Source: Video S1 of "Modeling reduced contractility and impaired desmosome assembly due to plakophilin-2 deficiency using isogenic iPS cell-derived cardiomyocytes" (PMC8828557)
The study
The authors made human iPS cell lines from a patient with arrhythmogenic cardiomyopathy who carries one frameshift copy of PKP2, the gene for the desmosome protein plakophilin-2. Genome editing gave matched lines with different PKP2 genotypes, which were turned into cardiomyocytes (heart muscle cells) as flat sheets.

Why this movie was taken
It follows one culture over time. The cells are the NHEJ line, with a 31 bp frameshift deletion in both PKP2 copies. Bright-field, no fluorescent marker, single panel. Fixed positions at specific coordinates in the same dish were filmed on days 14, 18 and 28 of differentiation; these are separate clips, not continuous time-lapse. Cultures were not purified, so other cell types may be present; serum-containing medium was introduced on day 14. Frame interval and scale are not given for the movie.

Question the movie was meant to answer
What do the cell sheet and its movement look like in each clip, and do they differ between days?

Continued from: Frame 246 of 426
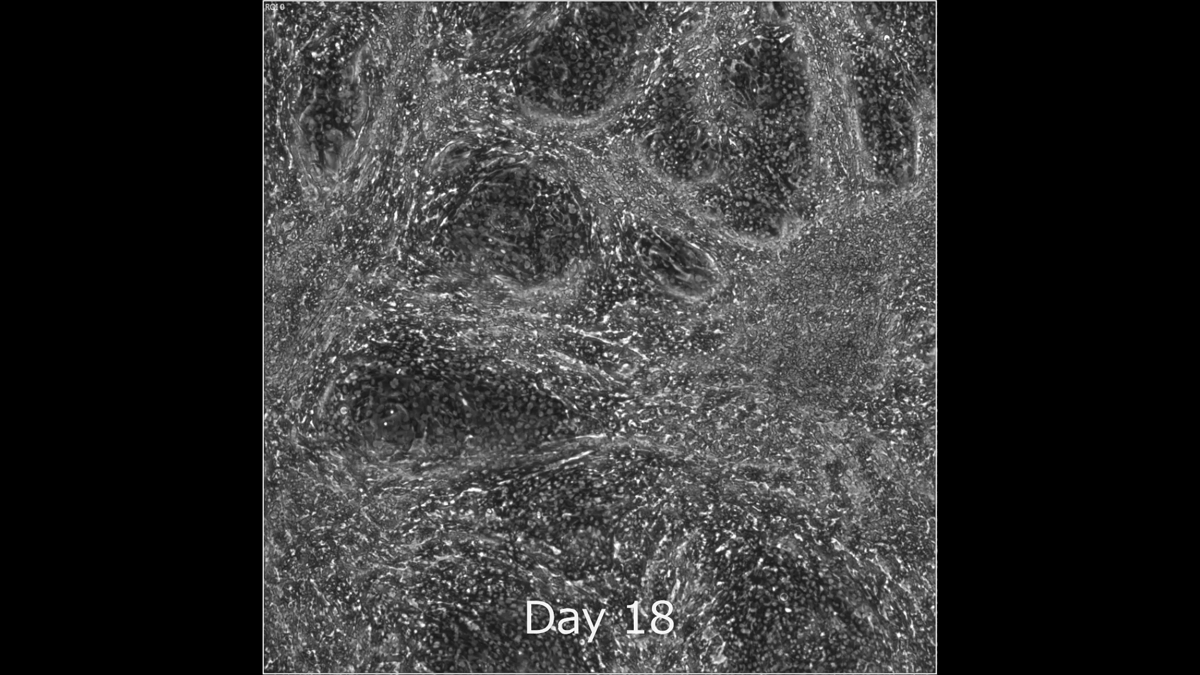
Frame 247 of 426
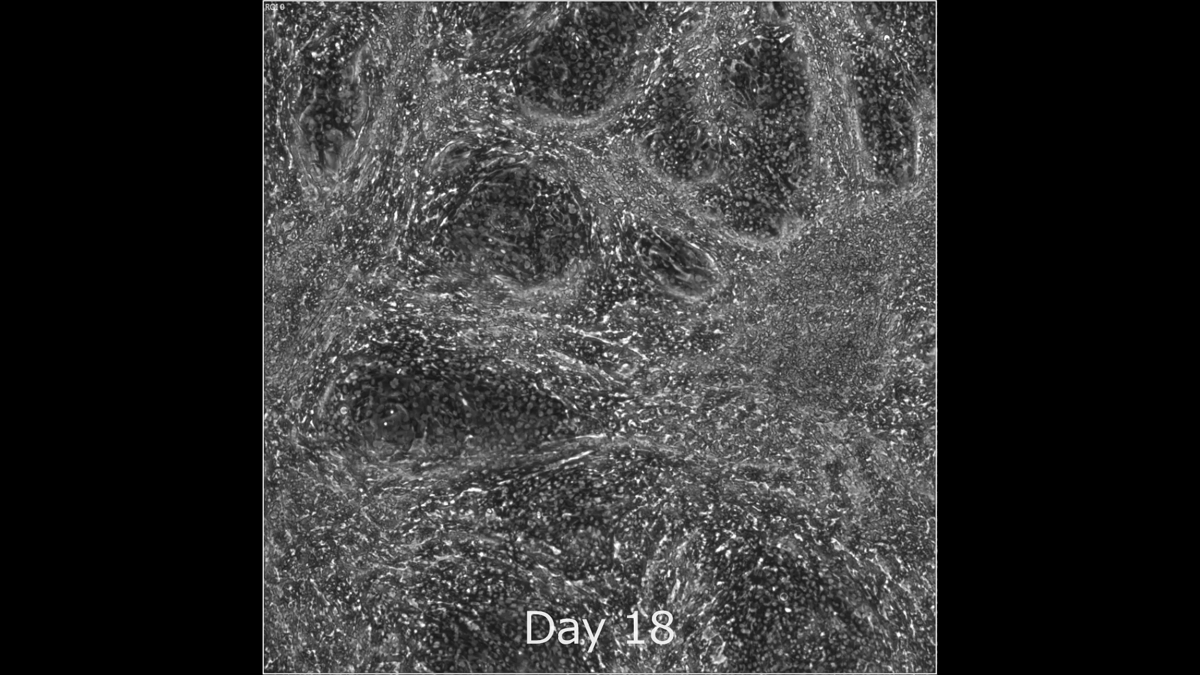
The right-hand cardiomyocytes are at the top of their contraction in this step. They keep the finer, compacted texture and move only slightly, as tissue does when it turns from shortening to relaxing, while the left-hand tissue has just begun its own beat and the lower-left tissue is at rest. The sheet is therefore in different phases at the same moment, in the order seen in the earlier beats.

The band of elongated cells keeps its course, the rounded cells in the patch do not shift, and no contact opens even with the right side at full pull.

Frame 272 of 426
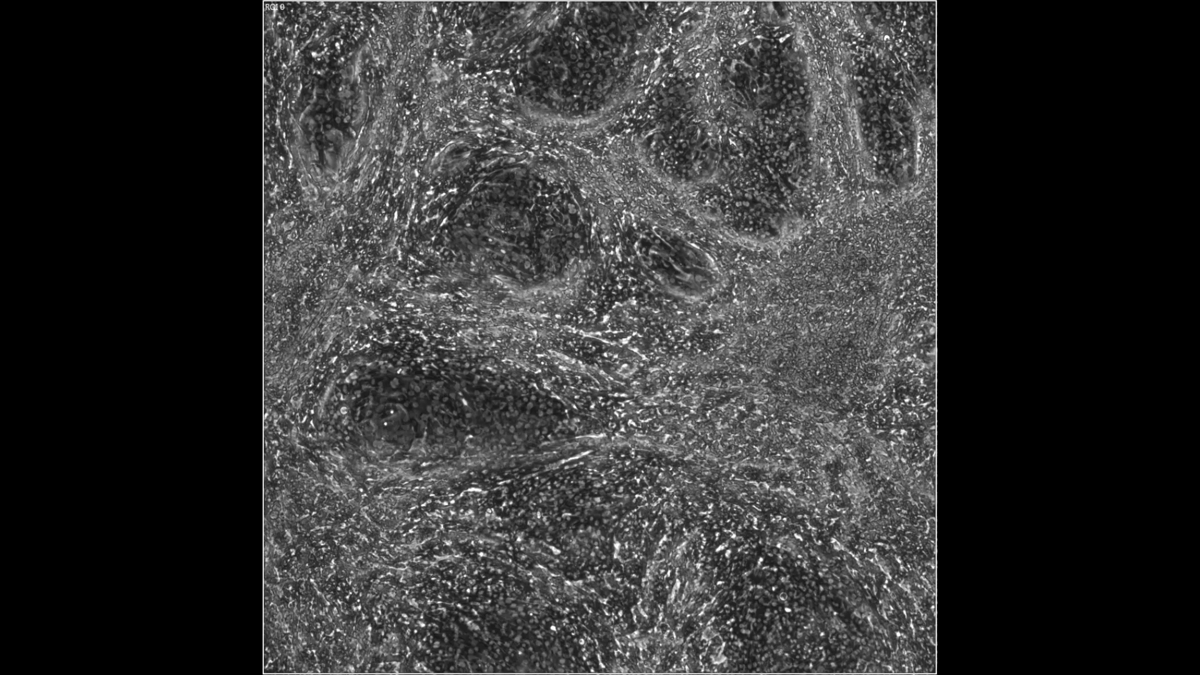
The right-hand cardiomyocytes relax, rest and contract again by about frame 270, one interval of about 23 frames after the last peak. In between, the left-hand tissue peaks at about 253 to 255 and the lower-left tissue at about 260. The coarser granules on the right return as those cells lengthen and are lost again as they shorten, so the texture change follows the beat.

The unchanged timing shows that the regions stay locked together to the end of this clip. The strand beside the upper-left patch takes part, although the patch itself is nearly still. The elongated band is tugged slightly with each beat on the right. With the caption gone, the uncovered area is continuous granular tissue without a tear, so these repeated contractions have not parted the contacts at day 18.

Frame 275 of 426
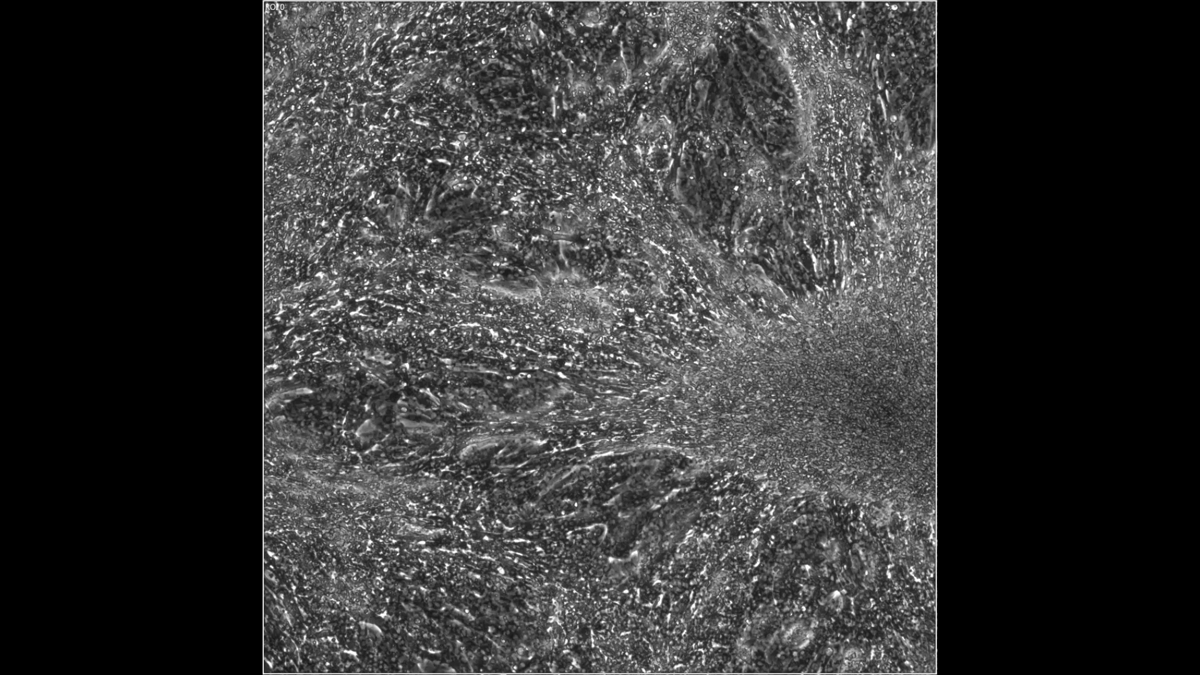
The sheet has probably been remodelled over days, because the movie cuts here to another clip, presumably day 28, though no day label shows yet. A large sparse patch at upper right and the dense tissue below it have rough counterparts, so this may be the same marked position, though alignment is imperfect.

If so, most rounded patches at upper left and centre have filled with granular tissue or lost their rims. The dense tissue on the right is finer-grained and more sharply set apart, with a darker core, and neighbouring cells align in streams that converge on it. Cells often align along sustained tension, so this tissue may be compacting and drawing the sheet toward it, through repeated cardiomyocyte shortening or steady pull by non-muscle cells. Non-muscle growth and matrix deposition could also fill the patches. No large tear is visible, so the remaining adhesions have kept the layer mostly continuous despite the expected loss of working plakophilin-2. Beating cannot be judged across a cut.

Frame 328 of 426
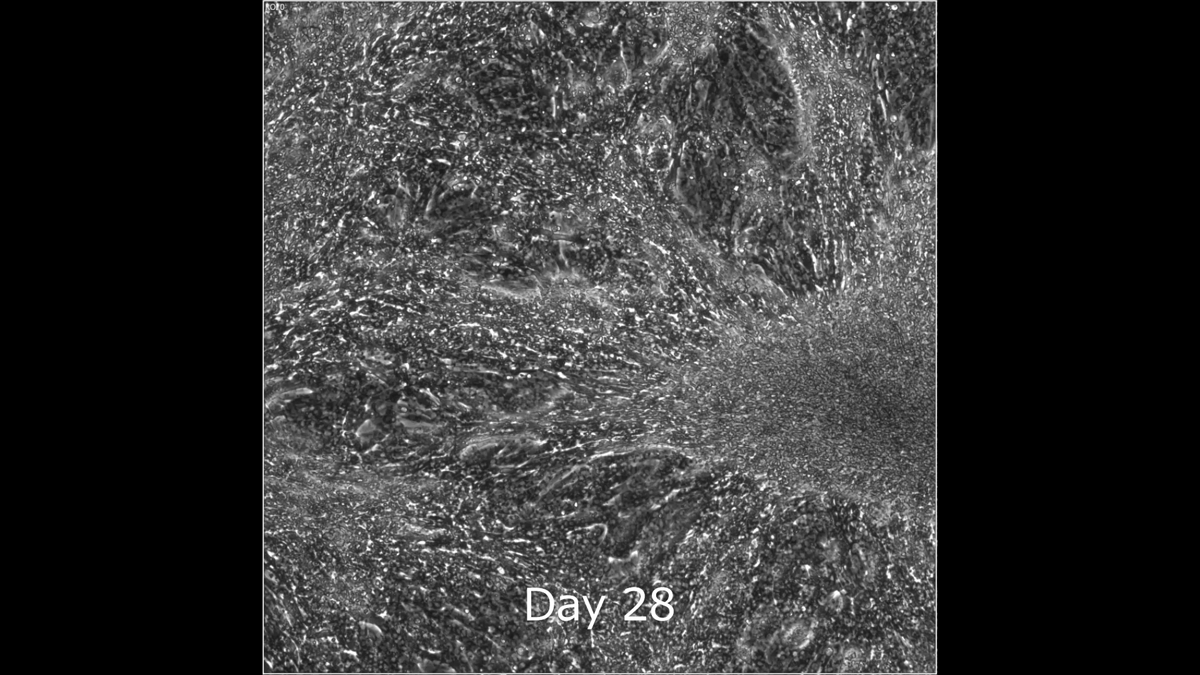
The cardiomyocytes still beat at day 28, now confirmed by the label, but in a few small areas. The dense tissue on the right contracts briefly at about frame 307, the tissue along the left edge and a patch at lower left at about 286 and 319, and the far upper-left tissue at about 293 and 325. Each is a short twitch followed by a longer rest, with about 33 frames between beats. Most of the sheet between these areas, including most of the elongated cells converging on the dense tissue, stays almost still.

The convergence is a standing arrangement that outlasts each beat, so steady tension, growth or matrix probably keeps the cells oriented. Fewer contracting cells, weaker contraction, or stiffening by non-muscle cells and matrix could each explain the small moving area, as could poor force transfer without working plakophilin-2. The movie cannot separate these. No contact opens.

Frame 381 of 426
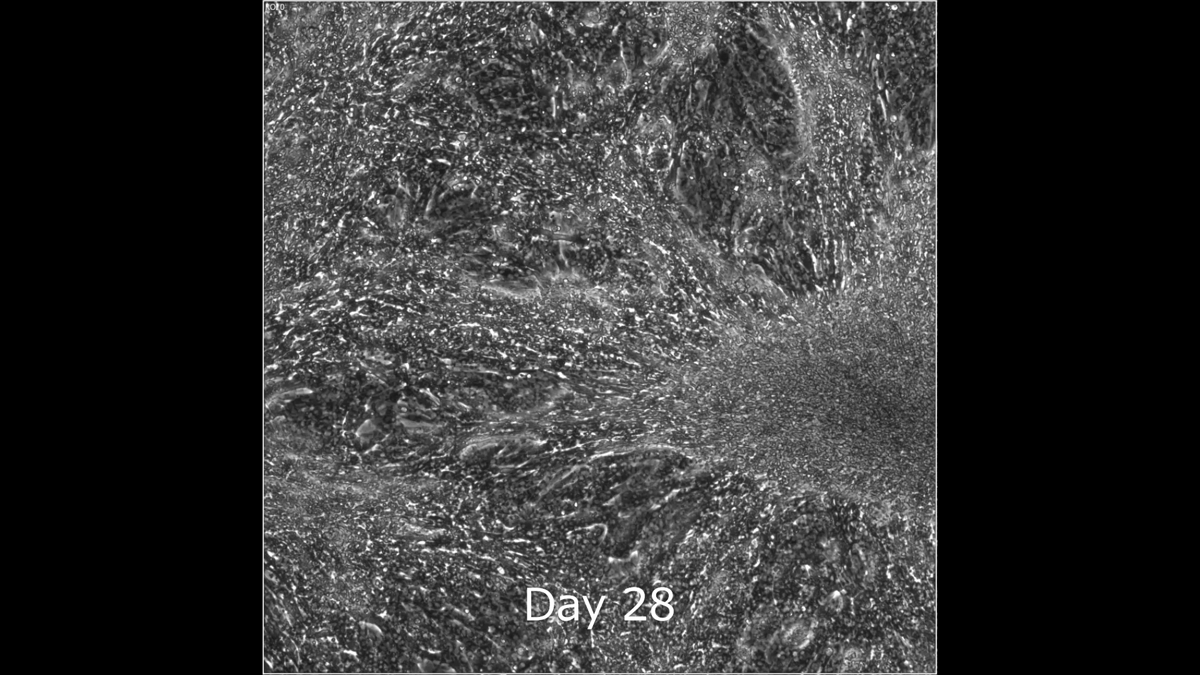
The dense tissue on the right beats twice more, at about frames 340 and 373, shrinking on average by just over 1% in area each time. The left-hand and lower-left areas beat about 12 frames after the first of these, and the far upper-left tissue about 6 frames later again. The elongated cells next to the dense tissue are stretched slightly as it shortens and then recover, but the movement fades within a short distance and the cells farther out hardly shift.

The left and right areas keep the same interval of about 33 frames and a fixed lag, although the tissue between them scarcely moves. They are probably still coupled electrically, either through that quiet tissue or by a route outside the view, while little pull is passed across. Stiff matrix, non-muscle cells or weak shortening could absorb it, as could poor force transfer without working plakophilin-2. No border opens under these beats.

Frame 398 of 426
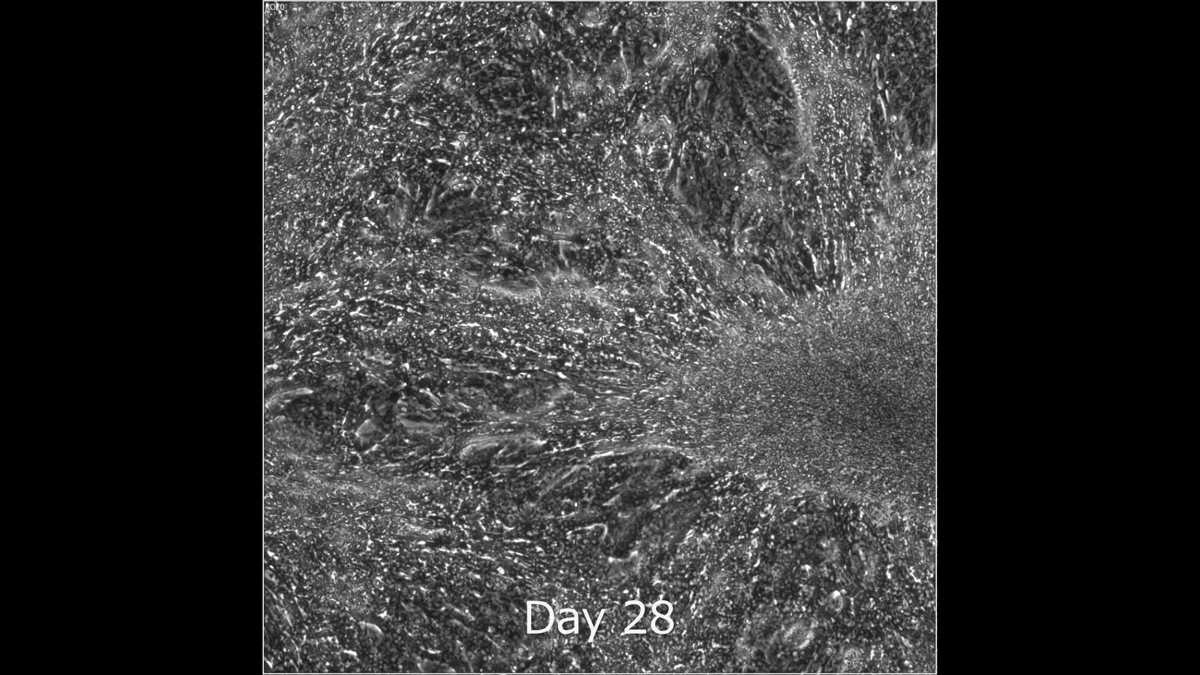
The left side of the sheet beats while the dense tissue on the right rests. Tissue along the left edge and the patch at lower left shorten to a peak at about frame 384, and the far upper-left tissue follows at about 391, keeping the order of the previous cycle. The dense tissue last peaked at about 373 and does not contract again in this interval.

The elongated cells streaming into the dense tissue, the curved rim among them and the folded edge of the sparse patch below stay in place, so the pull from the left-hand beats does not reach them visibly. Their alignment is kept between beats, probably by steady tension or matrix. No contact opens where the beating tissue meets the still tissue.

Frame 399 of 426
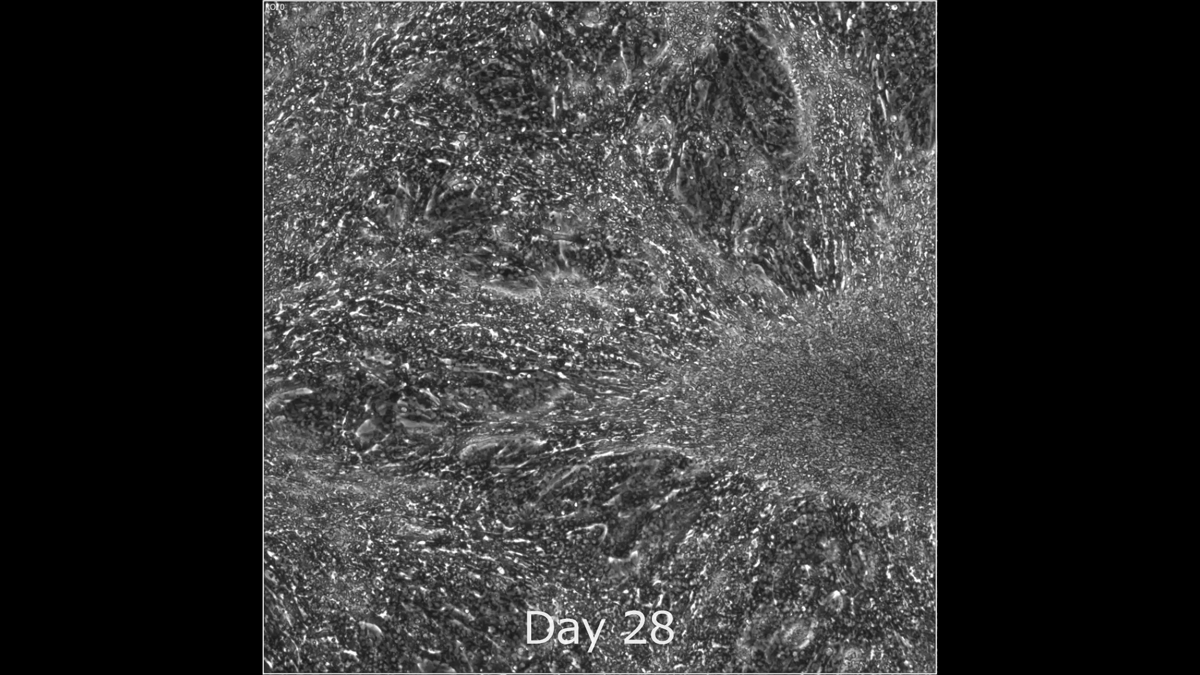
The day 28 cardiomyocytes are in the pause between beats. The left-hand areas have finished their twitch and the dense tissue on the right has not yet begun its next, so nothing contracts clearly in this single step. Such a pause occupies much of each cycle in this clip.

The elongated cells running into the dense tissue, the curved rim beneath them and the hooked edge of the sparse patch keep their shape and spacing at rest. Their alignment therefore does not depend on an ongoing contraction; steady tension, growth or matrix probably maintains it. No contact opens.

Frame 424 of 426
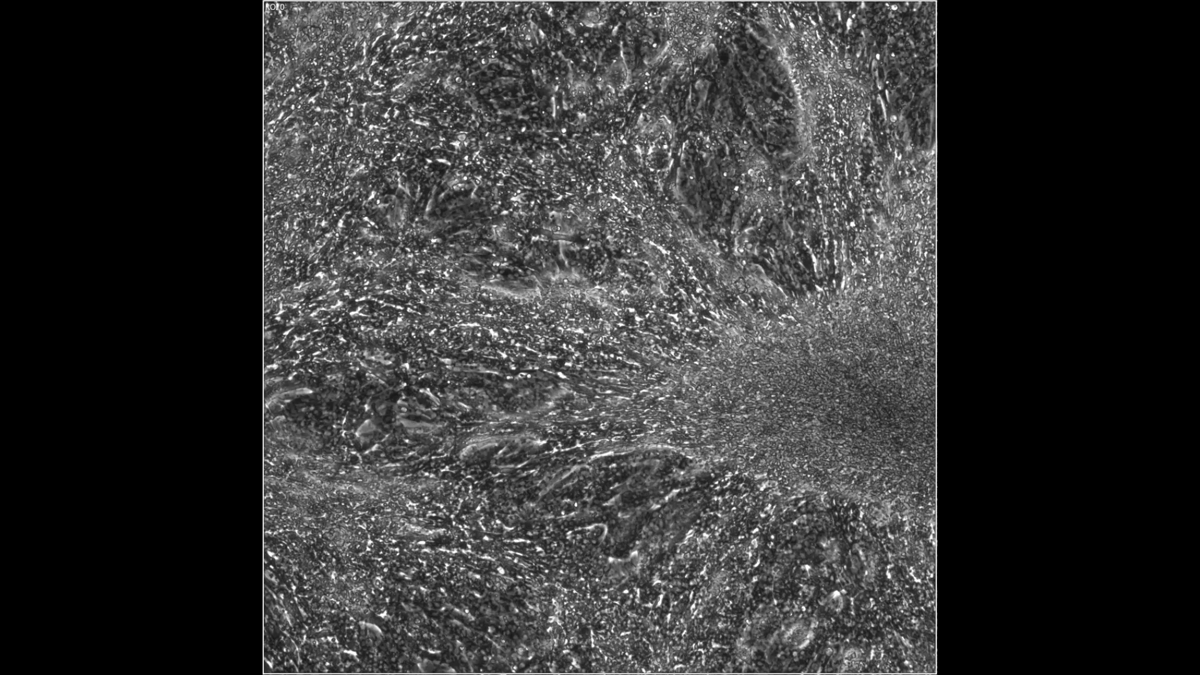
One more cycle runs to the end of the day 28 clip: the dense tissue on the right contracts at about frame 405, the left-hand and lower-left areas at about 417, and the far upper-left tissue is shortening as the clip ends. The elongated cells farther from the dense tissue, the arched rim and the hooked edge of the sparse patch hardly move, and no contact opens. The departing label uncovers more continuous granular tissue, without a tear.

Across the three clips both architecture and movement differ. At day 14 dense strands between rounded patches beat out of step; at day 18 a more continuous sheet beats strongly to one rhythm with fixed lags; at day 28 short, slower-paced twitches are confined to a few areas and most of the sheet is still. Loss of contracting cells, weaker shortening, or growth of non-muscle tissue and matrix could each reduce the movement, as could poor force transfer without working plakophilin-2. The sheet stays largely connected under its own beats on all three days.

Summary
Cardiomyocytes shorten when calcium activates their sarcomeres, and cell junctions and matrix carry that pull across the sheet. Plakophilin-2 normally helps assemble desmosomes, which anchor desmin filaments at contacts; these cells should have little or none that works.

At day 14 (frames 1–122) the cells form a mostly connected, uneven layer with rounded sparse patches, several thick-rimmed, and a loose mesh beside a possible gap. Dense strands between the patches beat about every 20 frames, out of step with one another, while the patches barely move. At day 18 (from frame 123) granular tissue occupies the mesh and gap, the lower thick rims are gone, and most dense tissue beats every 23 frames with fixed lags: right side first in the order seen, left side 7–9 frames later, lower left about 14. At day 28 (frames 275–424) the dense region on the right is more sharply set apart, elongated cells converge on it, and most upper-left and central patches are filled or rimless. Short twitches come every 33 frames in that region and in a few left-hand areas, and the tissue between is almost still. A corner tag that appears to read ROI 0 in all three clips supports one position, though landmarks match only roughly. No contact visibly opens during any beat.

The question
Sheet and movement both differ between days. The layer goes from rimmed patches and a loose mesh (frame 109), to a more continuous sheet (frame 246), to cells aligned toward a dense region (frames 328, 424). No large tear appears in the later clips.

Movement first becomes larger and coordinated, then shrinks. Tissue that moves clearly with the beat covers about 39% of the field at day 14, 58% at day 18 and 20% at day 28. Area shrinks by about 1% at each beat in active strands at day 14, 2–3% at day 18, and just over 1% in the dense region at day 28. Real time and scale are not given, so rates per minute and distances cannot be stated.

In the two similar day 14–18–28 movies of this paper, whose genotypes are not labelled in the image, the moving area at day 28 stays above half the field. The day 28 decline here is therefore not common to all lines, but one field per line cannot assign it to plakophilin-2 loss. In other work, monolayers with both PKP2 copies mutated contracted less although single cells contracted more [PMC13148952], so weak junctions are a plausible cause.

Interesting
1. Unsynchronised strands at day 14 become one rhythm with fixed lags by day 18. Gap-junction contact across the closing layer may have joined separate pacemakers. The timing change is clear; its cause is a guess. Calcium or voltage imaging with connexin-43 staining, before and after cutting the bridges between strands, would test it.

2. At day 28 the left and right areas keep the same interval although the tissue between them hardly moves. Excitation may still pass where pull does not, through quiet tissue or by a route outside the view. The shared interval is clear, the route is not. Voltage imaging together with displacement mapping would separate failed excitation from failed shortening or force transfer.

3. Elongated cells converge on the dense region, are stretched slightly at its border when it beats, and stay aligned between beats. Steady tension, non-muscle growth or matrix may hold them. The alignment is clear; its cause is uncertain. Troponin and fibroblast staining would identify the cells, and laser cuts beside the region, with and without blebbistatin, would test tension by recoil.

